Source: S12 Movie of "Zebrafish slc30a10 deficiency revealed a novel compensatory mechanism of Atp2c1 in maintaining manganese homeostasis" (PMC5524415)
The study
The authors use CRISPR/Cas9 to make zebrafish lacking working slc30a10. In humans, mutations in this manganese (Mn) transporter gene cause a disorder with high Mn, movement problems and liver disease. They add Mn to the water at different ages and examine survival, movement, liver colour and Mn content.

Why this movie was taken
It is part of a comparison of when Mn exposure begins. Mutant embryos were kept in 250 µM Mn for 72 h starting at 3 days post-fertilization (dpf) and filmed at 6 dpf; a comparison group, not shown here, was exposed for 24 h starting at 5 dpf. The view is a single panel of several fish in a round dish under ordinary light, with no fluorescent marker. The paper's escape test is a touch on the tail with a soft tip. No clock or scale bar is visible in the frames checked; frame interval and playback speed are not stated.

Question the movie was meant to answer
After this exposure, how do the mutants swim and hold their posture, and how do they respond if touched?

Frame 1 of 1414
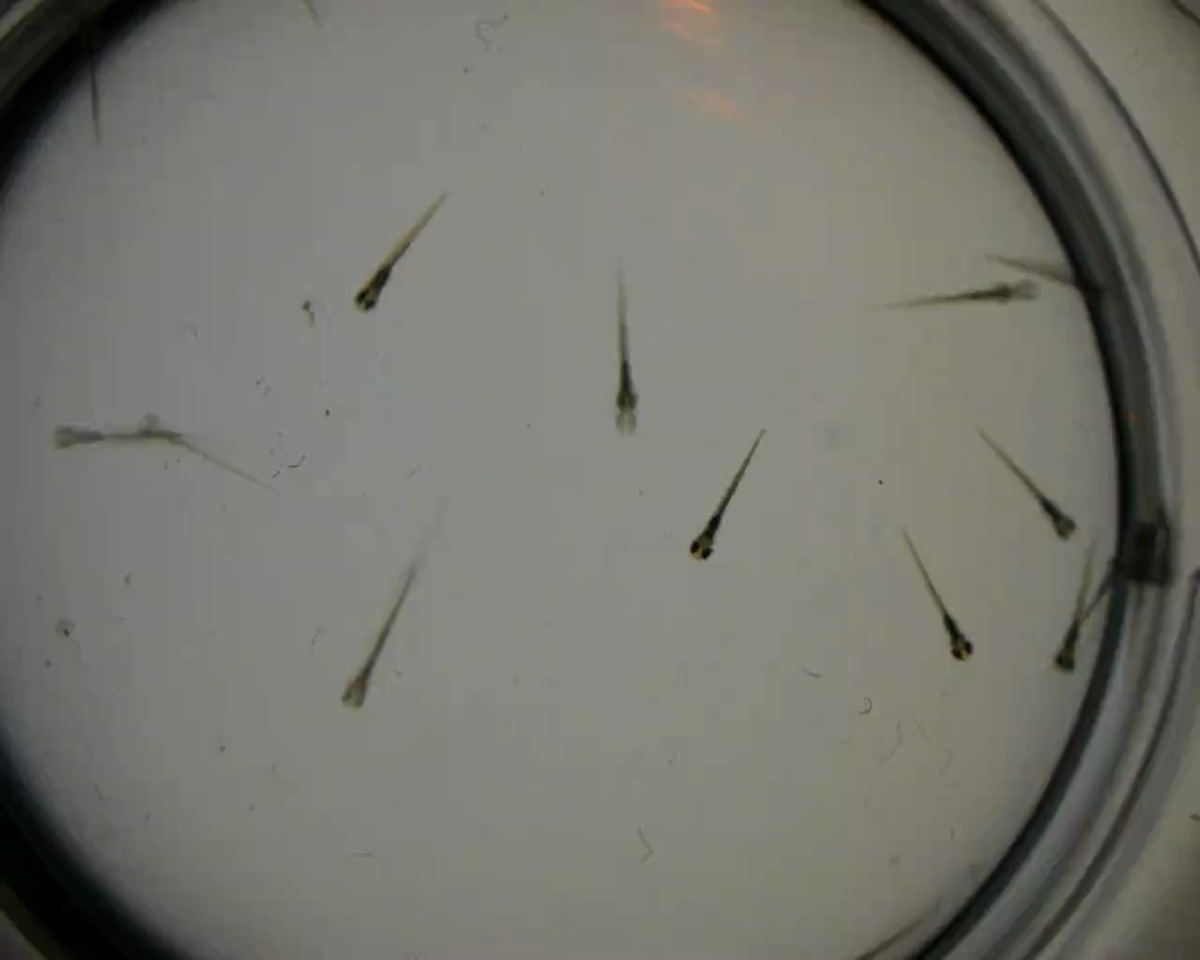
These are 6 dpf zebrafish larvae without working Slc30a10, a transporter that moves Mn out of cells. In other work, its activity in liver and gut clears Mn from the body (PMC11141921). In Mn-treated wild-type larvae, Mn impairs the hair cells that sense balance and flow and alters dopaminergic circuits, so fish float on their sides with curved spines (PMC4213728). Exposure from 3 to 6 dpf spans the period when larvae normally inflate the swim bladder and begin sustained swimming. Healthy larvae of this age stay belly-down, using inner-ear input and tail and fin corrections, and swim in short bouts. A tail touch normally excites sensory neurons, which recruit hindbrain escape neurons (including Mauthner cells) and spinal motor neurons to bend the body and drive it away. The movie can test whether balance, spontaneous swimming and this reflex survive.

At the start, at least ten larvae are scattered, mostly with straight trunks and tails, so there is no general tail curling. Several show two dark eyes flanking the head, consistent with an upright, back-up posture. Others have faint heads or fading tails. One pale larva near the edge looks sharply bent, but it has a second head-like thickening at the bend, so it is more likely two blended positions of a turning fish than a bent body. One frame cannot show swimming or touch responses.

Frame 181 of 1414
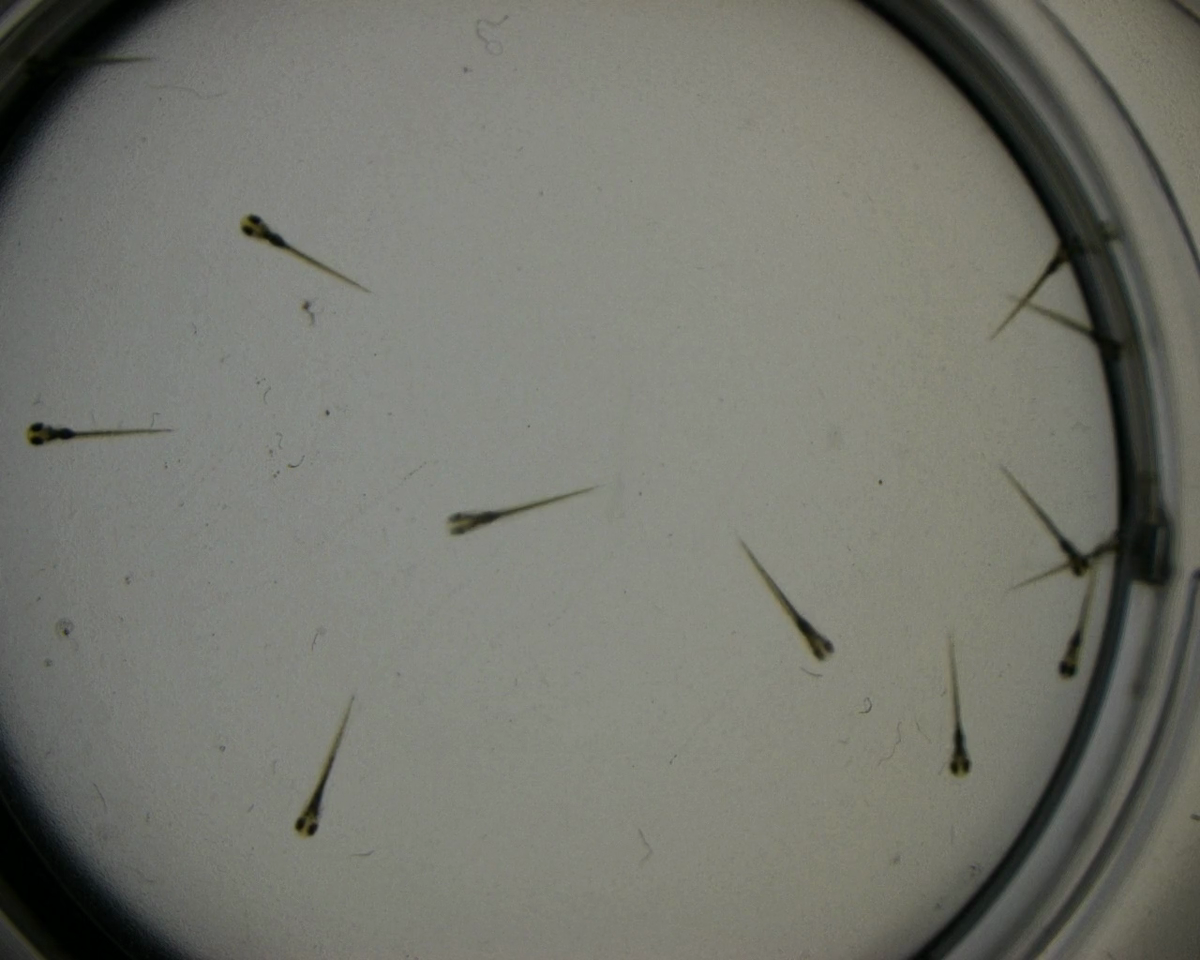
These mutants still swim spontaneously: larvae rest, make a brief move, then rest in a new place or heading. One central larva holds its position for most of the interval, then quickly reorients and travels toward the wall. Its neighbour glides forward in short steps before making a large turn, and another turns sharply near the opposite side. No probe is visible, so these look like self-started bouts rather than touch responses. In other work, brainstem neurons trigger such bouts and spinal circuits alternate left and right muscle contractions, so this pathway probably still works here.

After moving, many larvae again rest straight with both eyes visible from above, suggesting that inner-ear-guided balance is largely kept. The larva that looked bent near the edge was never bent: its old tail line fades where it lay while a straight, upright body darkens ahead of it, as after a simple turn. The other faint bodies are likewise motion blended between frames. Subtle slowing cannot be judged without controls or timing, and the escape reflex remains untested.

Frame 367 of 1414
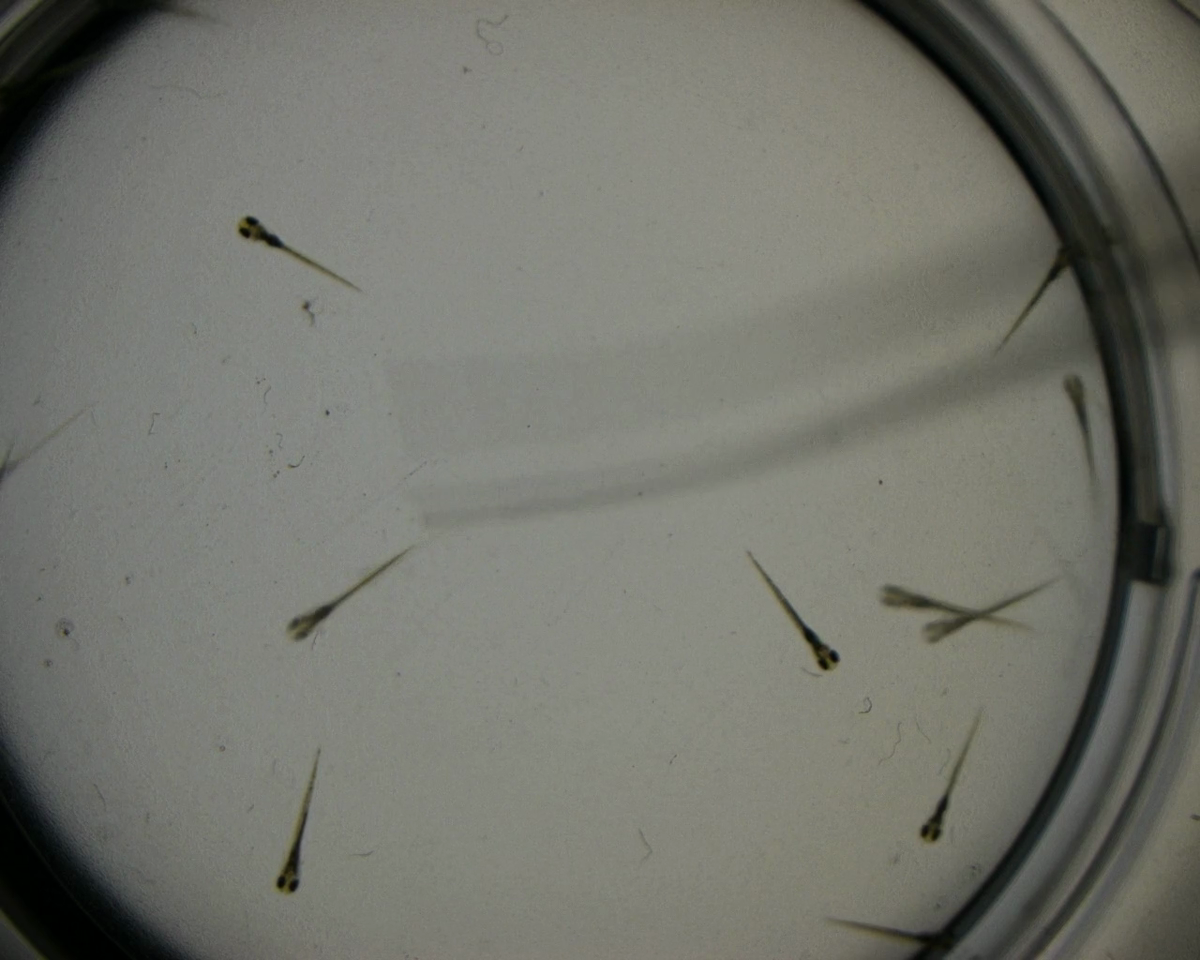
The larvae now face a touch stimulus, and the central one responds by moving forward. It had already made a small turn on its own before the probe appeared. The tip then reached its tail while it stayed still; by this frame it has advanced roughly half a body length or more, away from the probe. This fits tail sensory neurons still driving brainstem and spinal circuits, and muscle that can contract. The frames do not resolve the fast initial bend, so they cannot show whether Mauthner cells fired, how quickly the larva reacted, or the exact moment of contact.

As the probe enters, several larvae leave the wall, two now crossing in open water. Water movement sensed by the lateral line or inner ear, or the passing shadow, could have set them off, but spontaneous bouts or contact with one another could too. Other larvae stay still, so the disturbance does not rouse every fish. The central larva ends straight rather than curled, with no obvious loss of posture.

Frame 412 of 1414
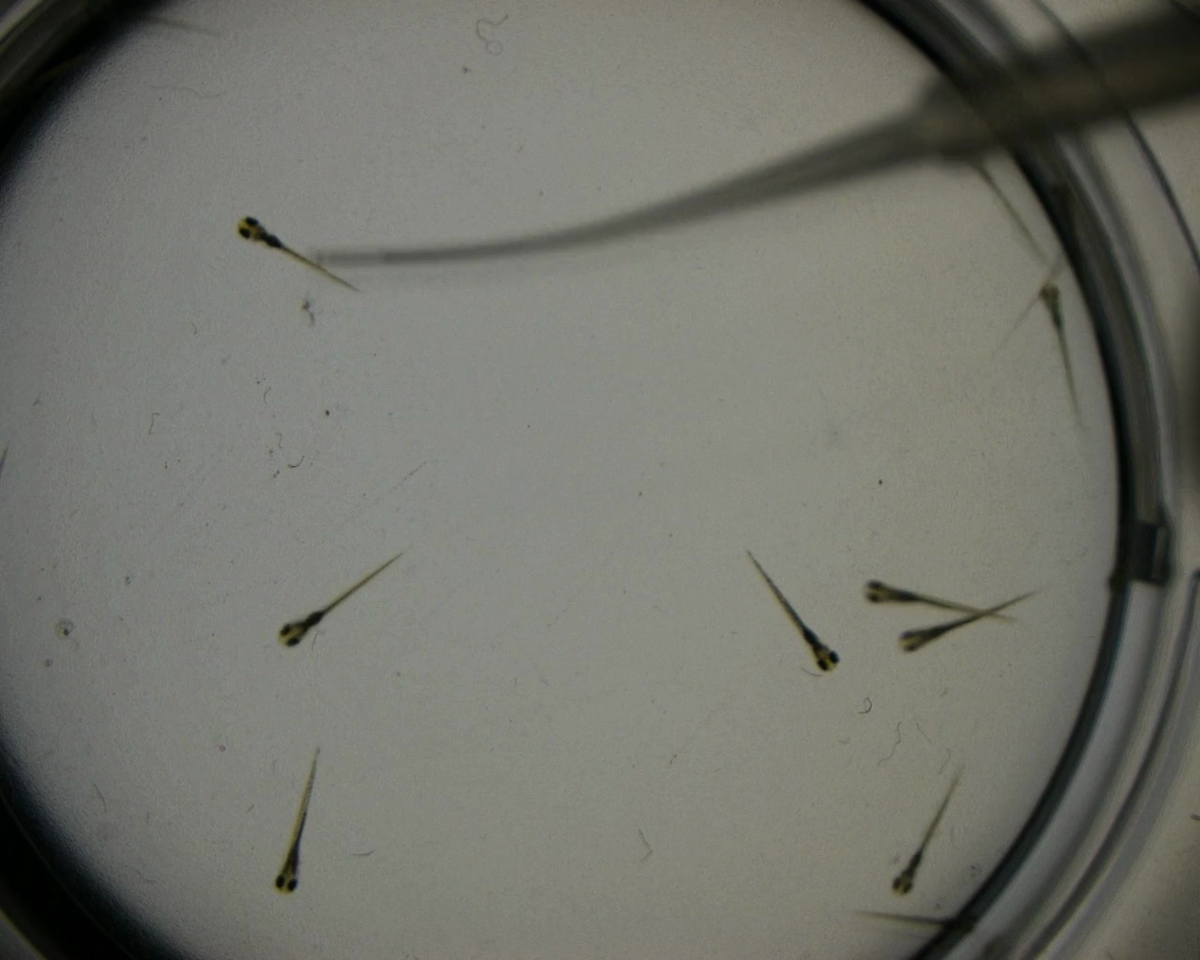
The probe now reaches a second larva, which has not responded so far. The tip first lies beside the end of its tail, then over mid-tail, yet the larva keeps the same place, heading and straight, upright posture. If the tip truly touched, the stimulus may have been too weak to make touch neurons recruit the escape circuit, or Mn may have dulled that pathway. The top view cannot exclude a tip held above the tail, so this is not yet a failed escape.

The larva touched earlier drifts only slightly farther and settles straight, having made a short displacement rather than a long flight. Near the wall, one larva advances in small steps until its head reaches a neighbour, which then swings to a new heading and moves off. Body contact or water flow may have triggered that turn, though a spontaneous bout is possible; the faint copies of its body are blended frames.

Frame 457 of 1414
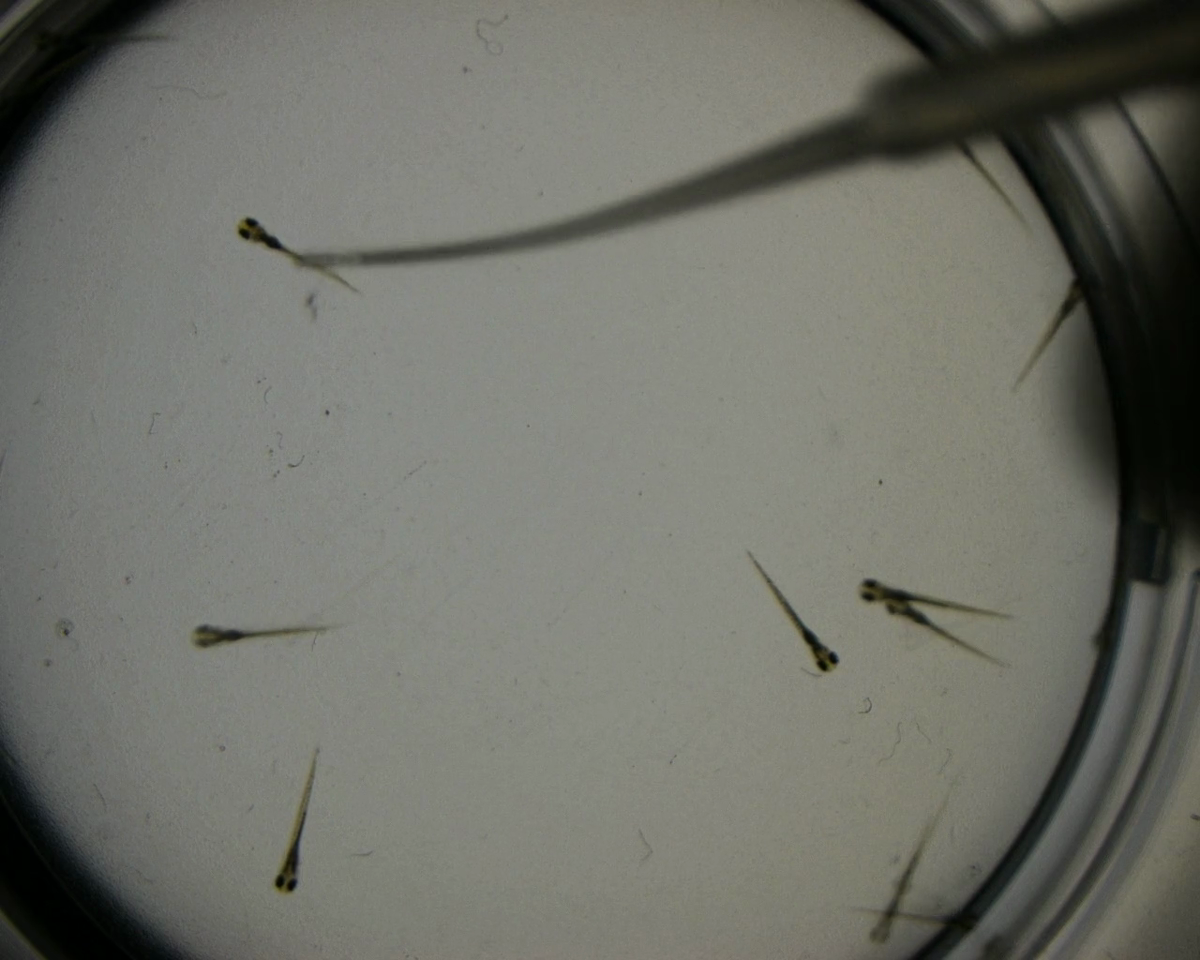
The probed larva still does not swim. It keeps the same place, heading and upright posture while the tip shifts forward over its tail toward the trunk. The tip now overlies the tail closely, which makes contact more likely, but depth remains uncertain. If it is touching, the slow approach could be a weak trigger: in other work, the turn a larva makes depends on how many of its touch-sensing Rohon-Beard neurons are driven (PMC4904276), so light contact may recruit too few. A circuit dulled by Mn is the alternative, still unproven without controls.

Other mutants do move meanwhile, so the lack of movement is not shared by the whole group. The first probed larva, now well away from the tip, makes a second bout of its own: it turns, advances about half a body length and stops straight. Its swimming circuit therefore remains ready after the earlier touch. One of the crossed pair swings around beside its neighbour, another turns until its head meets the wall, and later one swims toward the wall. These look like ordinary short bouts, though water movement or body contact may have prompted some.

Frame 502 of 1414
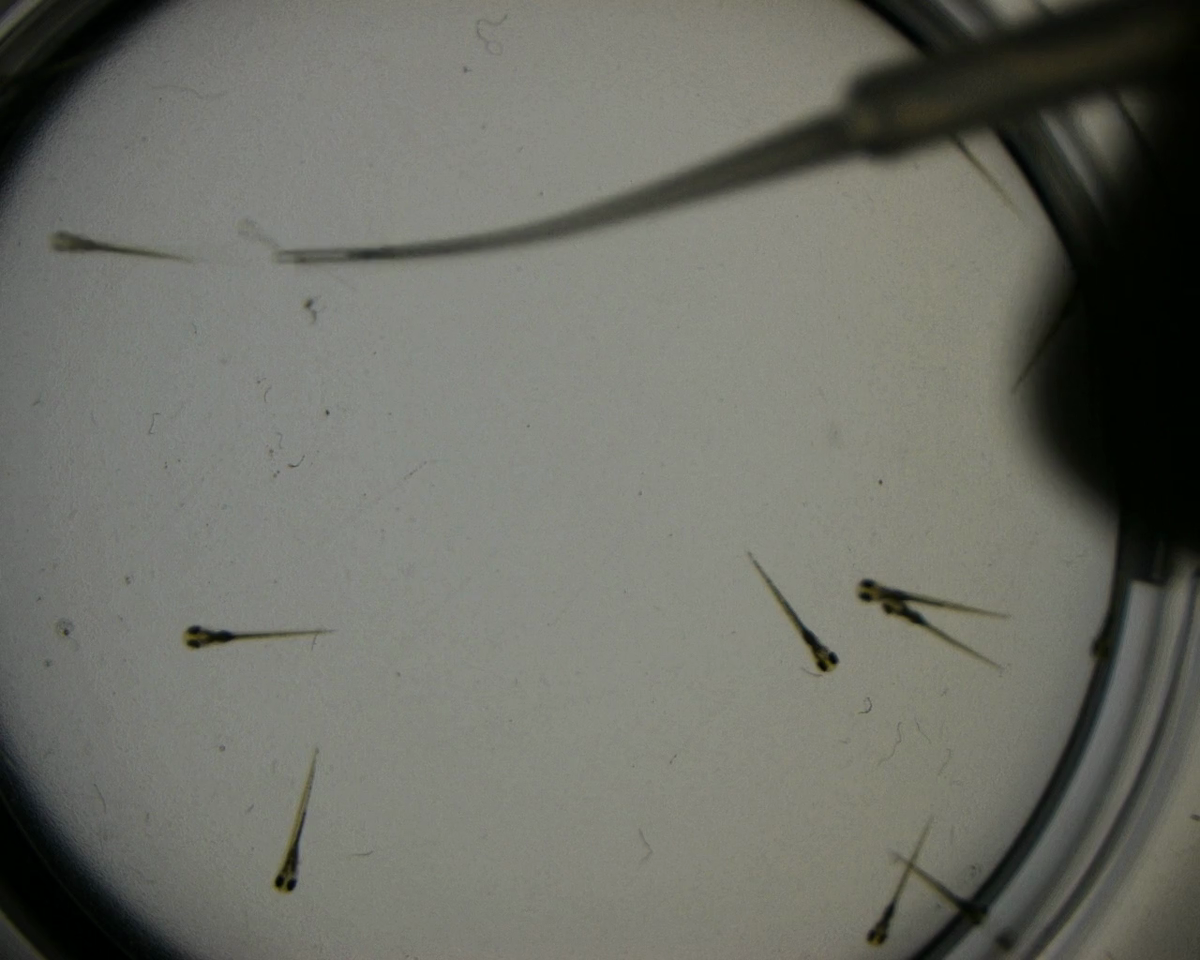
The probed larva now swims away, so its sensory-to-motor escape pathway can still drive a strong movement. After staying still under the tip, it abruptly covers about one body length, turning slightly so that its head points directly away from the probe. It then glides a little farther with a straight trunk and tail. The pale copy left at the tip is its old position blended into the frames. The timing and direction favour touch as the trigger, although a spontaneous bout is possible. The earlier stillness now looks more like a weak or missed touch than a lost reflex, though a raised threshold from Mn remains possible. Reaction time and the initial bend cannot be read here.

Most other larvae stay put, so this movement did not rouse the group. One larva at the wall swings its tail to a new angle, and another edges forward slightly, perhaps as spontaneous movements. A larva beside the approaching dark shadow does not visibly respond.

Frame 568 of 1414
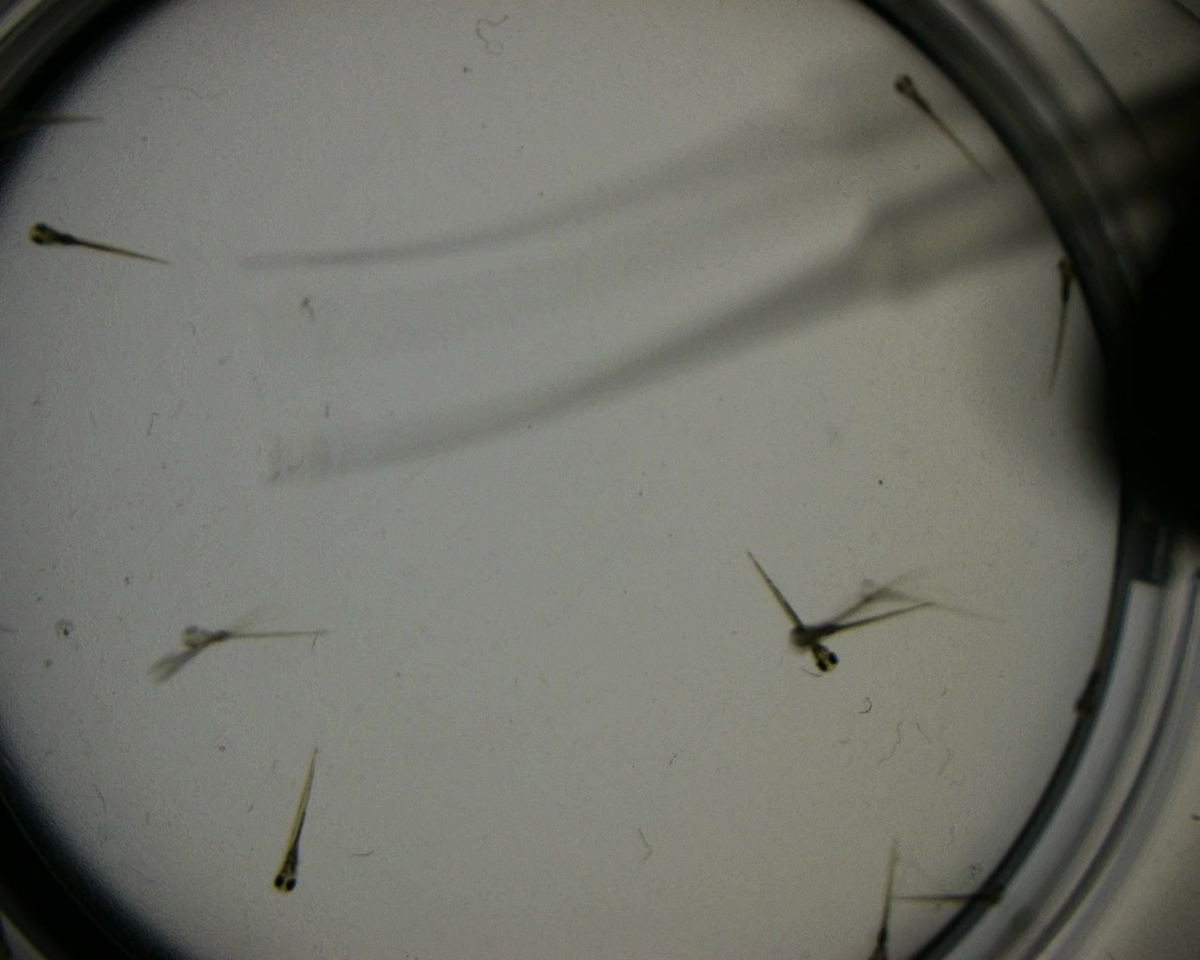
The mutant that fled the probe has gone back to rest: it glides slightly farther, then stays straight and upright while the tip lingers behind its tail. Its response was thus one short displacement, so the swimming circuit stopped without repeated bends or loss of balance. Whether healthy larvae would have swum farther cannot be judged here.

As the probe then sweeps across the dish, the first probed larva, at rest since its last bout, turns and starts moving while the tip is still about a body length from it. Touch is unlikely; hair cells sensing flow, vision of the moving probe or a spontaneous bout could explain it.

Untouched mutants also keep moving. One of the close pair turns and swims until its head overlaps a neighbour, which stays still; its former partner moves only as the probe sweeps. Two crossing larvae near the wall also shift apart in heading. The larva beside the shadow has changed heading too, though the shadow hid when it turned.

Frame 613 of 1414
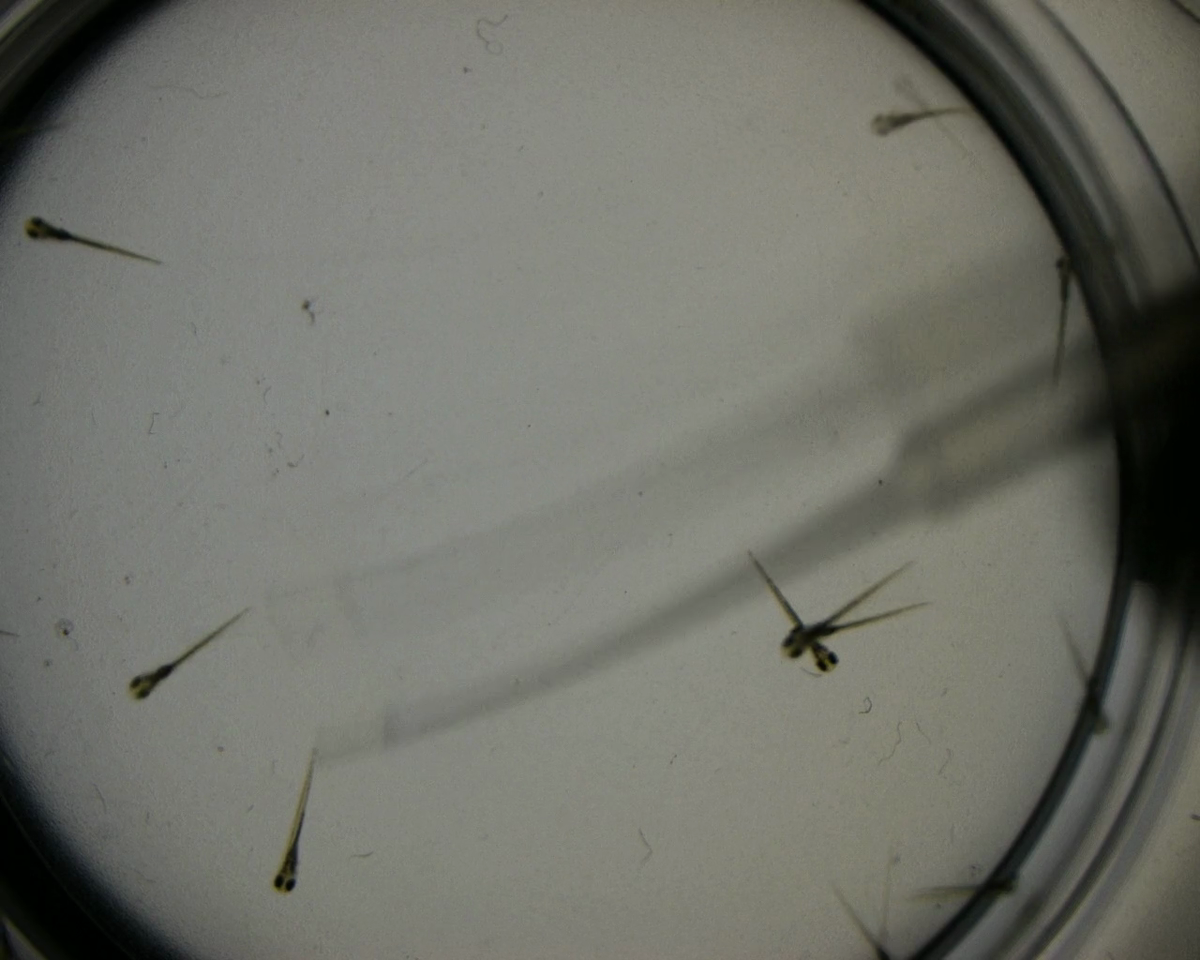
The first probed larva's early movement ends as a single bout: it swings to a new heading, advances a little under half a body length, and rests straight and upright. The probe tip then comes to the end of its tail and pauses, its second test, but the larva does not swim. Contact is uncertain and would be only at the tail's very end, so a weak or missed touch explains this as well as a circuit dulled by Mn. This fish did leave the tip once, so the reflex is not absent; having just moved may also make it briefly less responsive. The probe next reaches the tail of a third larva, which has not yet moved.

As the probe shifts, a larva near the far wall turns sharply, and others along the wall swing their tails to new angles. None is near the tip, so moving water, the probe's shadow or spontaneous bouts are likelier than touch. Three larvae with their heads together stay put, and so does the larva beside the shadow, suggesting that neither continued body contact nor the disturbance reliably triggers swimming.

